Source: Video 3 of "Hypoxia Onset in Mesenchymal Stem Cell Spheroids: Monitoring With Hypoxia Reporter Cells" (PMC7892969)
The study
The authors use human adipose tissue-derived mesenchymal stem cells (hAD-MSCs) carrying a genetic hypoxia sensor (HRE-dUnaG) to ask how cell number and the method of making spheroids affect oxygen supply in these cell aggregates. UnaG is a green fluorescent protein made when HIF-1α is stabilised under low oxygen; its maturation does not itself need oxygen.

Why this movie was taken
It follows reporter cells seeded in microstructured plates, made for producing many spheroids at once in an array of microwells. Four panels: bright field on the left, green (GFP channel, UnaG) on the right; top row 20 × 10^4 cells per well (about 270 per microwell), bottom row 100 × 10^4 (about 1,300 per microwell), printed as "20x104" and "100x104". Incubator microscope; methods state one image per minute. The playback interval, total time and position of the fields within the well are not certain. No clock or scale bar.

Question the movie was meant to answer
How do the cells in the microwells change over time, and does reporter fluorescence change at either seeding density, and if so when and where?

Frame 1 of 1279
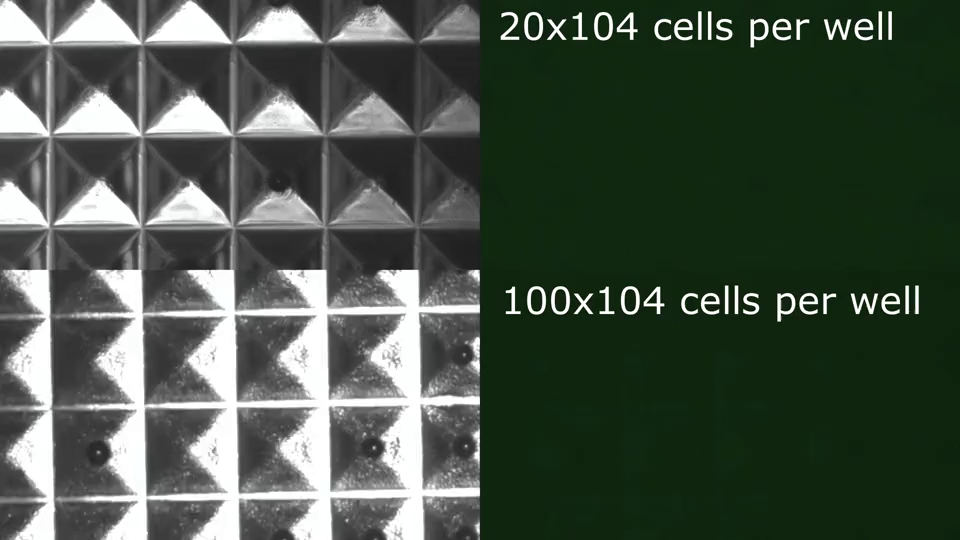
These human mesenchymal stem cells have only just been seeded into pyramid-shaped microwells, whose sloping walls funnel settling cells toward the tip. In other work, such cells attach to one another through cadherins and matrix, then pull together by actomyosin contraction into a compact spheroid. Their oxygen supply depends on diffusion through the medium above set against their own respiration. When oxygen is plentiful, prolyl hydroxylases mark HIF-1α for destruction; when it runs short, HIF-1α persists and drives UnaG from the hypoxia response elements. Because transcription and translation come first, fluorescence should lag the oxygen drop. The experiment asks whether roughly five times more cells per microwell tips that balance.

At present the cells have not formed spheroids. At the higher density, they lie as a loose, grainy scatter across the walls, still apparently separate. At the lower density, few cells can be made out, mainly as roughness near some pit centres, though wall shading could hide others. The sharp dark spheres with bright centres are probably trapped air bubbles rather than aggregates. Neither population shows UnaG above background, so HIF signalling has not produced detectable reporter; this does not measure oxygen itself, which could already be falling.

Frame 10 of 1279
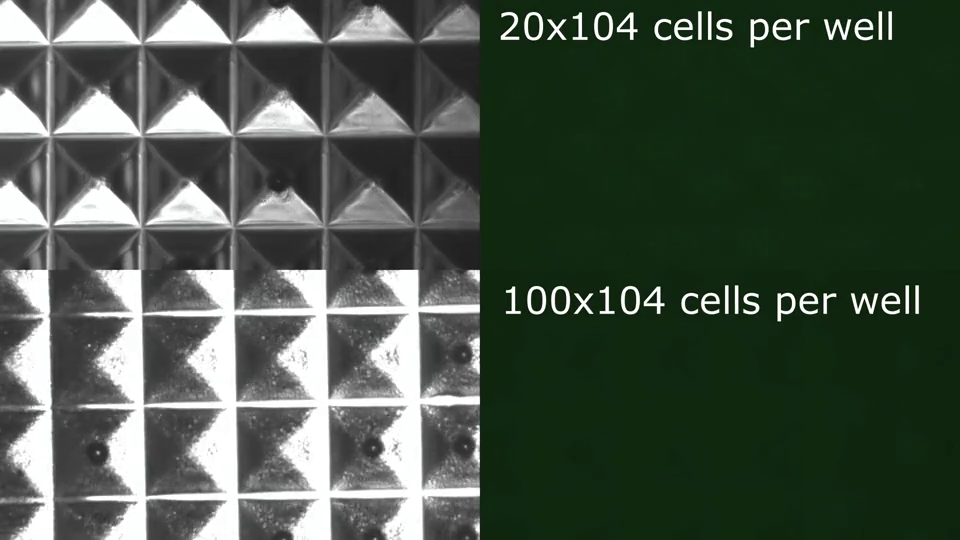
The cells at the higher density are still a loose, unbonded population. Their grainy texture on the sloping walls rearranges from frame to frame without gathering into a clump or clearing from the slopes, so they are probably being jostled, rolling or settling rather than pulling on one another. Cohesive contraction would instead draw neighbours steadily toward the pit tips and leave bare wall behind. If each frame is about a minute, this interval is only some ten minutes, which is short for cadherin contacts to mature and actomyosin to compact an aggregate.

At the lower density, slightly more roughness sits at a few pit tips, consistent with a few cells sliding down to the bottom, though the change is close to the limit of what wall shading allows me to judge.

UnaG remains at background at both densities. Even if respiration is already lowering oxygen around the denser cells, there has been little time to stabilise HIF-1α and then make detectable reporter.

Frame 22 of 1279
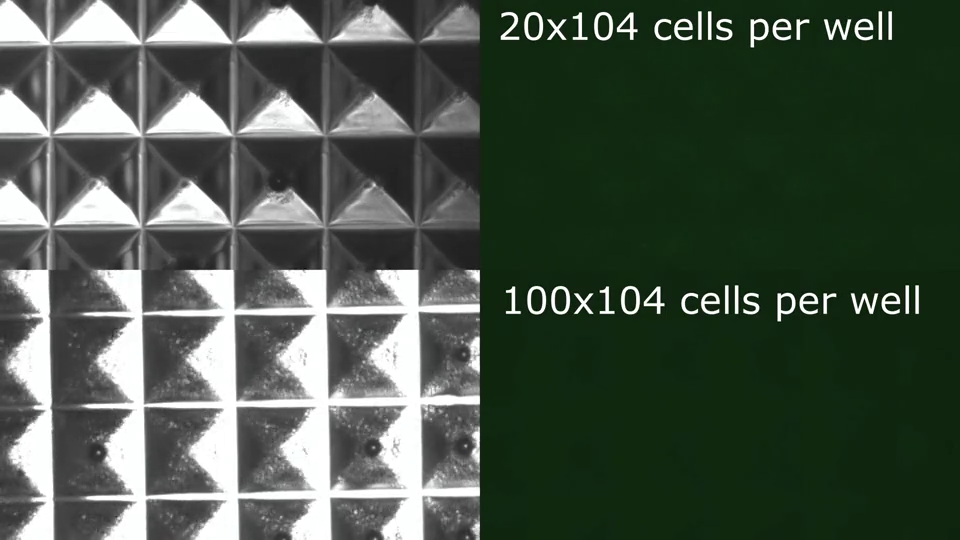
The cells are still in the settling phase at both densities, with no sign of collective compaction. At the higher density, individual grains on the slopes keep changing places, yet the slopes stay covered and no rounded mass grows at the pit tips. The population therefore still looks like separate cells, although early contacts too weak to move neighbours could already be forming. At the lower density, the small rough patches at several pit tips persist, probably a few cells held there by gravity and the walls rather than a bonded aggregate.

The dark spheres become smaller while keeping their smooth outline and bright centre, and they draw in no surrounding cells. This strengthens the reading that they are air bubbles, probably dissolving into the medium, rather than contracting spheroids.

UnaG stays at background at both densities, so there is still no detectable reporter response to low oxygen.

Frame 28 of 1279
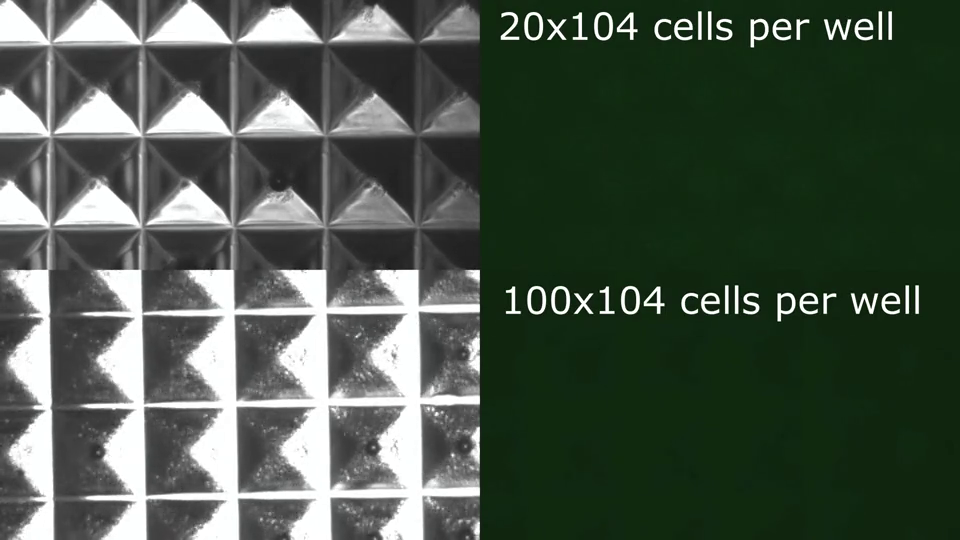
The cells at both densities remain in the pre-aggregation phase, with no visible collective contraction over these six frames. At the higher density, individual grains still shift on the slopes, but the walls stay covered and no compact mass with a defined edge forms near the pit tips. Gravity and small fluid movements are enough to explain this. Adhesion may be starting at contacts too fine to see, but it is not yet moving neighbours together. At the lower density, the rough patches at the tips hold their place without rounding up.

The dark spheres continue to shrink, the already small one fastest. This fits dissolving air bubbles, because higher internal pressure speeds gas loss from smaller ones. They could briefly supply some extra oxygen to nearby cells, though nothing here tests that.

UnaG remains at background at both densities, so the fivefold difference in cell number has not yet produced a detectable HIF reporter response.

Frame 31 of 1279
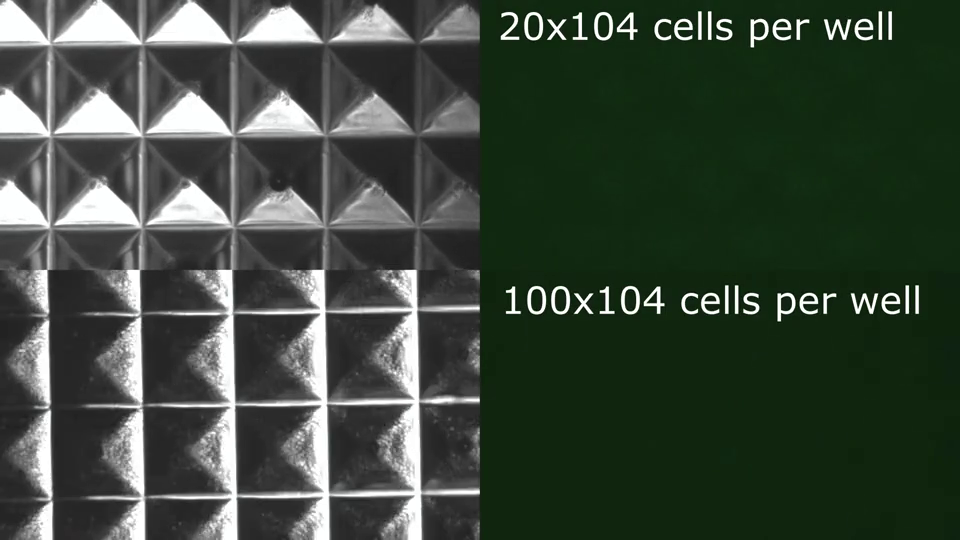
The denser cells are still unconsolidated, and many more of them are now visible than before. A crowded, grainy layer covers one sloping face in each microwell, continuing toward the tip with no rounded edge or bare wall behind it. This face was previously washed out, so my earlier picture of a loose scatter probably underestimated local crowding. The sudden loss of glare affects only the denser well while the low-density well is unchanged, which points to altered exposure rather than cells migrating together. Grains on the adjoining slopes are now harder to see, so I cannot tell whether those cells moved.

Smaller remnants of the dark spheres can still be found at a couple of tips in the denser well, so they are continuing to shrink and the recording has probably not lost much time here; the others are hidden or dissolved. The sphere at lower density remains, and the cells at the pit tips hold their place.

UnaG stays undetected at both densities. A faint haze that followed the microwell walls in the reporter channel of the denser well disappears together with the glare, so it was stray light, not HIF-driven reporter.

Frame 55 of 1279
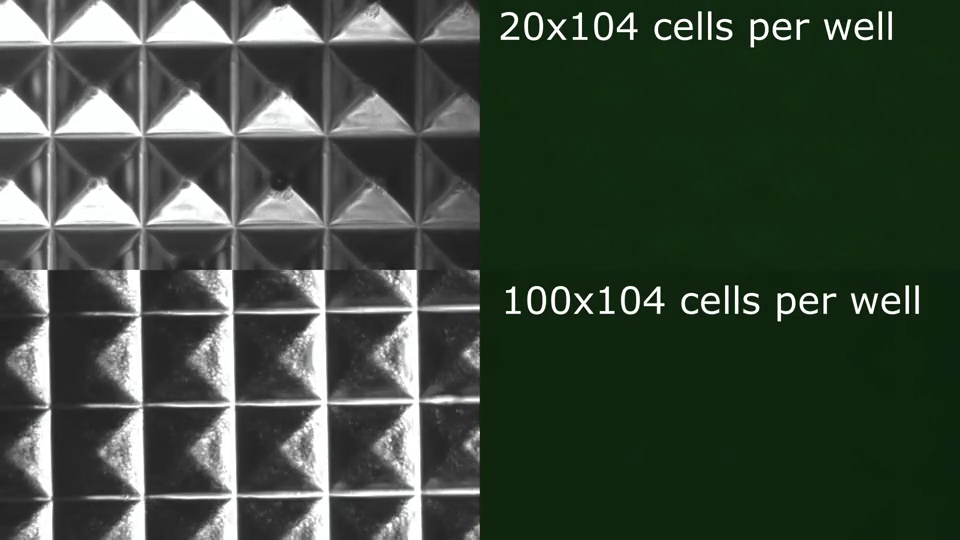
The denser cells are probably beginning to act as a connected layer. The grainy covering on the visible slopes starts to withdraw from the upper wall, most clearly in the microwells toward one side of the field, where a smooth strip of bare wall opens near the rim and persists in the later frames of this interval. The layer now has an edge, as expected if early cell-cell contacts let neighbours pull together. Cells sliding downhill under gravity could also clear the rim, and the changed lighting makes the bare strip easier to see, so contraction is not yet proven. No rounded spheroid has formed.

At the lower density, the small groups at some pit tips look slightly smoother and less ragged, perhaps from early cohesion, but this is near the detection limit. The last dark spheres in the denser well disappear, and the one at lower density keeps shrinking slowly, as dissolving air bubbles should.

UnaG stays at background at both densities: this early change in the dense layer precedes any detectable HIF reporter response.

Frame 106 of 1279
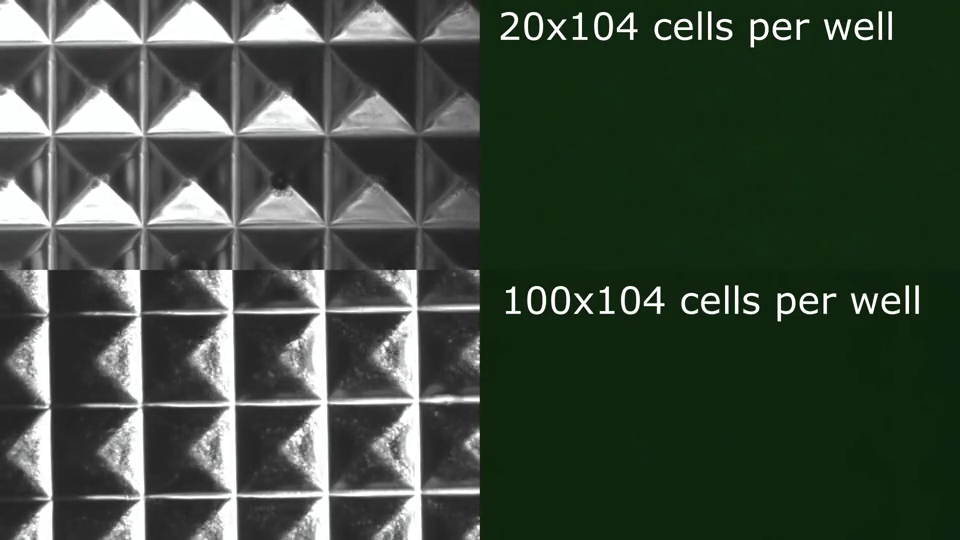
The denser cells are probably continuing a slow, partial consolidation. Their grainy layer still covers most of the visible slope, but the smooth strip near the rim persists and, in some microwells, looks slightly wider, with the layer edge drawn a little toward the tip. There is no sudden collapse, and individual grains still shift. This fits weak cell-cell contacts strengthening while actomyosin tension begins to pull neighbours together, although slow downhill sliding would look similar. No rounded spheroid is visible.

At the lower density, some small groups at the pit tips protrude less and look smoother than before, which may reflect cohesion or deeper settling; the wall shading hides which. The remaining dark sphere shrinks only slightly and keeps its smooth outline and glint, with a few grainy cells still lying against it, so it remains a bubble rather than an aggregate.

UnaG stays at background at both densities. The cells could already be consuming oxygen faster where they are crowded, but any HIF-1α response has not yet built up detectable reporter.

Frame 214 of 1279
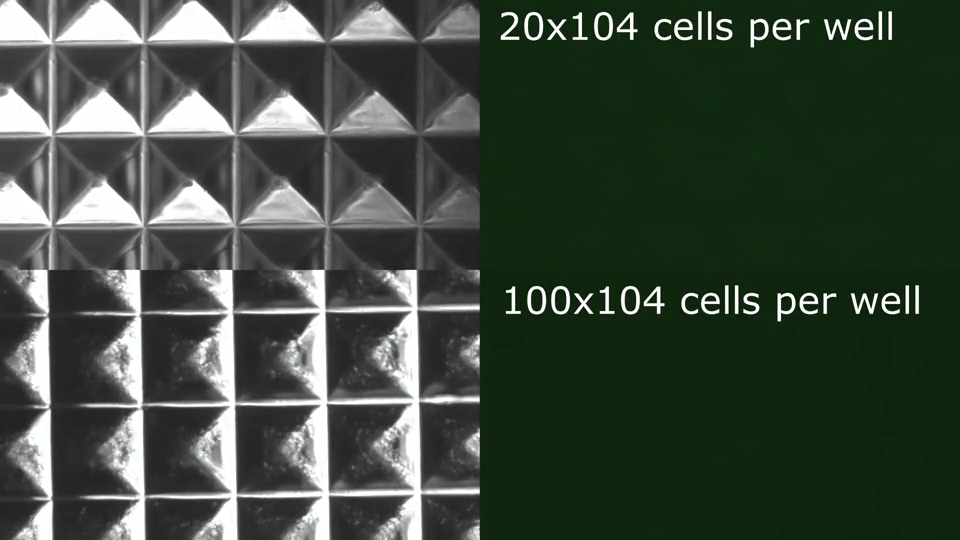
The denser cells are now pulling together as a sheet, and the process has spread to more microwells. Smooth bare wall opens near the rim in microwells that were still covered, at different times in neighbouring pits, while the grainy layer gathers into a thicker, lumpier mass that reaches around the tip onto the adjoining slopes. The layer leaves with a continuous edge and few stragglers, which favours cells linked by adhesions and drawn in by actomyosin tension over single cells sliding down, though gravity probably helps. The uneven timing suggests each pit consolidates on its own, perhaps according to local cell number. No compact spheroid has formed yet.

At the lower density, most small tip groups change little. The dark sphere shrinks faster and vanishes, as a dissolving bubble does, and the cells that had lain against it gather as a small grainy group in the tip it had occupied.

UnaG stays at background at both densities, so early consolidation has not been accompanied by a detectable HIF response.

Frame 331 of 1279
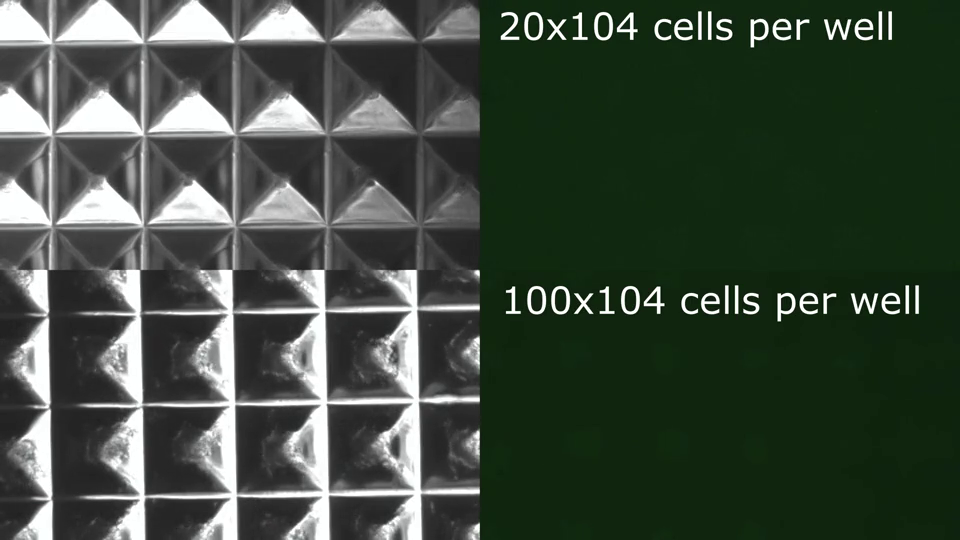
The denser cells now behave as cohesive aggregates in nearly every visible microwell, and their hypoxia reporter has begun to appear. The grainy layer keeps withdrawing from the rim, including in pits that lagged before, and becomes a smoother mass with a curved outline around the tip, where single cells are harder to pick out. Gravity alone would pile cells up without smoothing their border, so this favours strengthening adhesions and actomyosin tension acting across the whole group. The change is gradual and still uneven between pits, and the masses are not yet compact spheroids.

UnaG emerges over the cell masses in most dense microwells from about frame 250 and climbs steadily from there. It is faint, but its regular spacing and continuous rise make noise unlikely; compression of the video could hide a slightly earlier start. HIF-1α is therefore probably stabilised before compaction. Since reporter lags the oxygen drop, oxygen probably fell while the cells were still a loose layer.

At the lower density, the small tip groups mostly hold their place, with one or two looking tighter, and there is no reporter signal.

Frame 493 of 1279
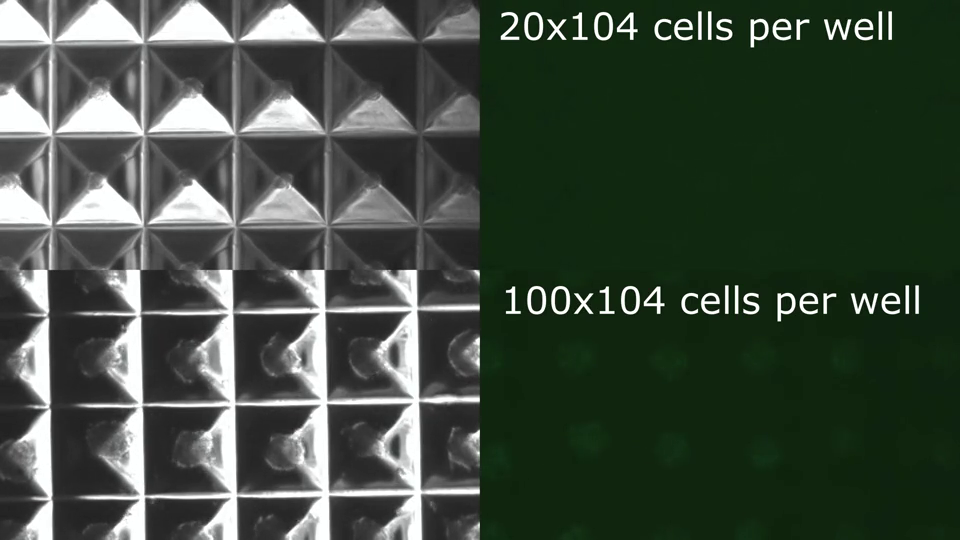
The denser cells have rounded into true aggregates, and their hypoxia reporter is rising clearly. UnaG contrast over the cell masses roughly triples across this interval, each patch lying over a mass, so HIF-1α is probably stabilised there. Crowding of about 1,300 cells in each pit may outpace local diffusion; alternatively, the million cells of the whole well may together draw down the shared medium. The patches brighten in step in neighbouring pits whatever the shape of the mass, which a shared drop would explain. Stacking of cells could concentrate weak autofluorescence and add to the signal. The broader, less compact masses glow too, so full compaction does not seem to be required; the blurred signal cannot show whether it starts in the core.

Over the same interval, these masses pull off the slopes into rounded bodies with defined edges, at different rates in neighbouring pits, as expected of actomyosin tension acting through strengthened adhesions.

At the lower density, the tip groups also round up into small, distinct knobs, yet UnaG stays at background. Aggregation alone therefore does not produce a detectable response; cell number probably matters, either in each pit or in the well as a whole.

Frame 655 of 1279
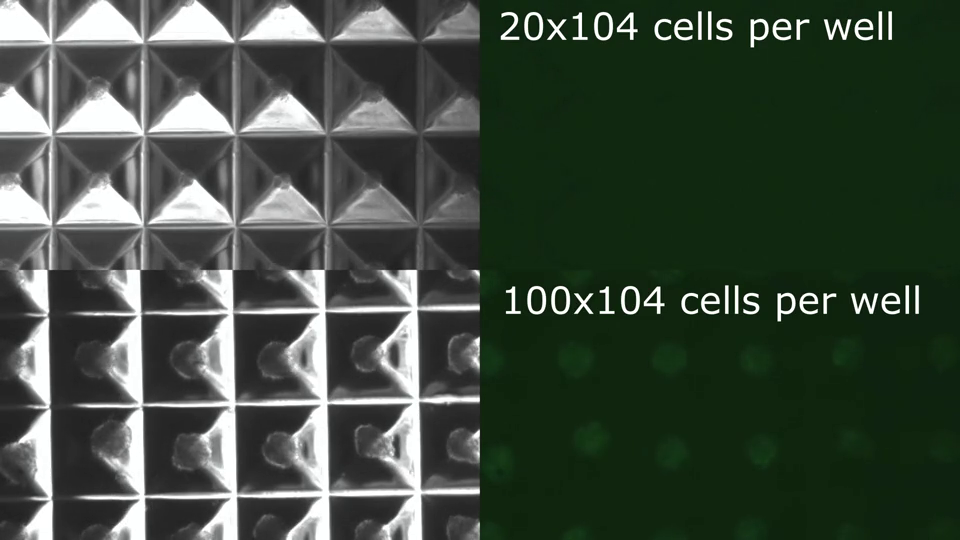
The dense aggregates are sustaining and strengthening their hypoxia response. UnaG brightens gradually over nearly every cell mass and now shows more distinct round patches. The aggregates shrink only modestly over this interval, so concentrated autofluorescence explains the rise less well than continued HIF-1α-driven synthesis. If the "d" in dUnaG marks a destabilised form, persistent signal would require ongoing production. Brightness differs between pits, perhaps with local cell number, though uneven illumination could contribute. The blurred signal spans whole aggregates, so a hypoxic core cannot be distinguished.

These masses also become rounder and smoother, and several shift or turn within their pits while keeping their form. They therefore move as bonded units, probably as actomyosin tension rounds them and they lose grip on the walls. A few remain angular, so compaction is still uneven.

At the lower density, the small knobs stay compact with little further change, and UnaG remains at background. Longer time as an aggregate has not triggered a detectable response there, which strengthens the case for cell number.

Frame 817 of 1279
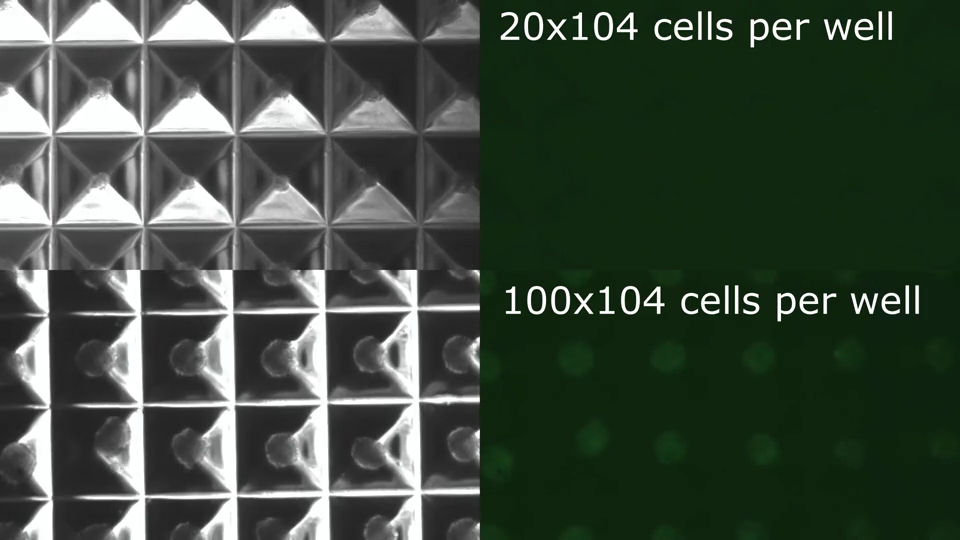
The dense aggregates are now settling as compact spheroids while their hypoxia response is sustained. Most become only slightly rounder and smoother, so compaction has slowed, probably because tension in the actomyosin cortex is approaching balance with the resistance of tightly packed cells. One aggregate travels up its pit wall and back to the tip without breaking apart, while its neighbours hardly move. This argues against a plate-wide disturbance; uneven traction on the wall followed by release is possible, as is local fluid motion. Another remains off the tip and irregular, probably still held by wall adhesions.

UnaG persists over the aggregates but rises little further. The travelling aggregate carries its patch with it, confirming that the signal belongs to the cells rather than to the well. Reporter production and loss may be nearing balance, though this does not show that oxygen has stabilised.

At the lower density, the small knobs stay compact with UnaG at background, so the density difference holds.

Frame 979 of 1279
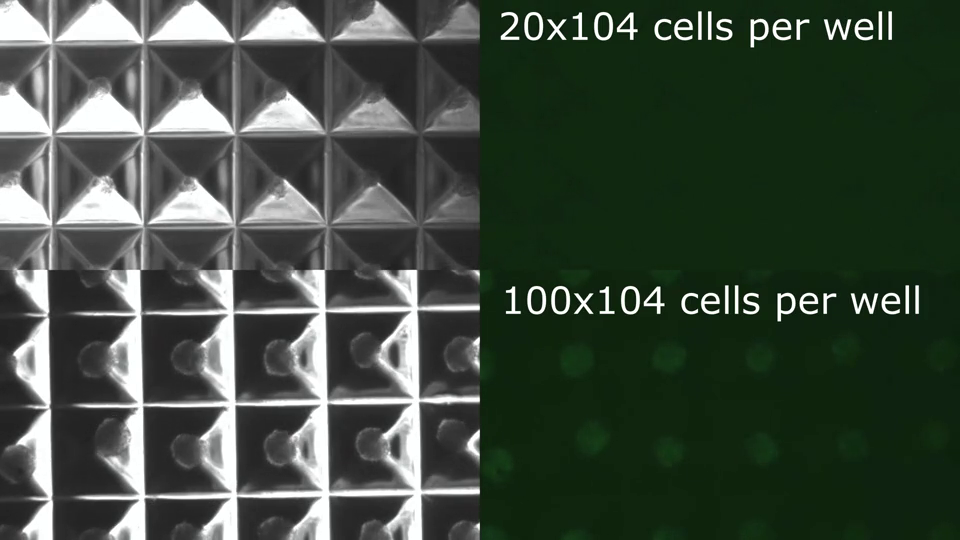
The dense aggregates are now mechanically mature spheroids whose hypoxia response reaches its peak. Their diameters and outlines hardly change, so compaction is close to its plateau. Two spheroids at one side of the field leave their pit tips at different times and stay displaced, without shedding cells or deforming much, while most neighbours hold their place. Weak wall adhesion probably leaves them free to roll, through uneven traction by surface cells or local fluid motion. The irregular aggregate stays off its tip, still apparently held by the wall.

UnaG moves with a displaced spheroid, peaks on average near frame 900 and is only slightly dimmer by the end of the interval. Reporter synthesis roughly matching loss would explain this, as would bleaching or focus changes masking a small rise; reoxygenation cannot be inferred.

At the lower density, most knobs stay compact at their tips, but in two pits near the same side the cell mass moves out onto the wall as a body, so leaving the tip is not peculiar to large spheroids. UnaG stays at background there, so prolonged aggregation still has not produced a detectable HIF response at this cell number.

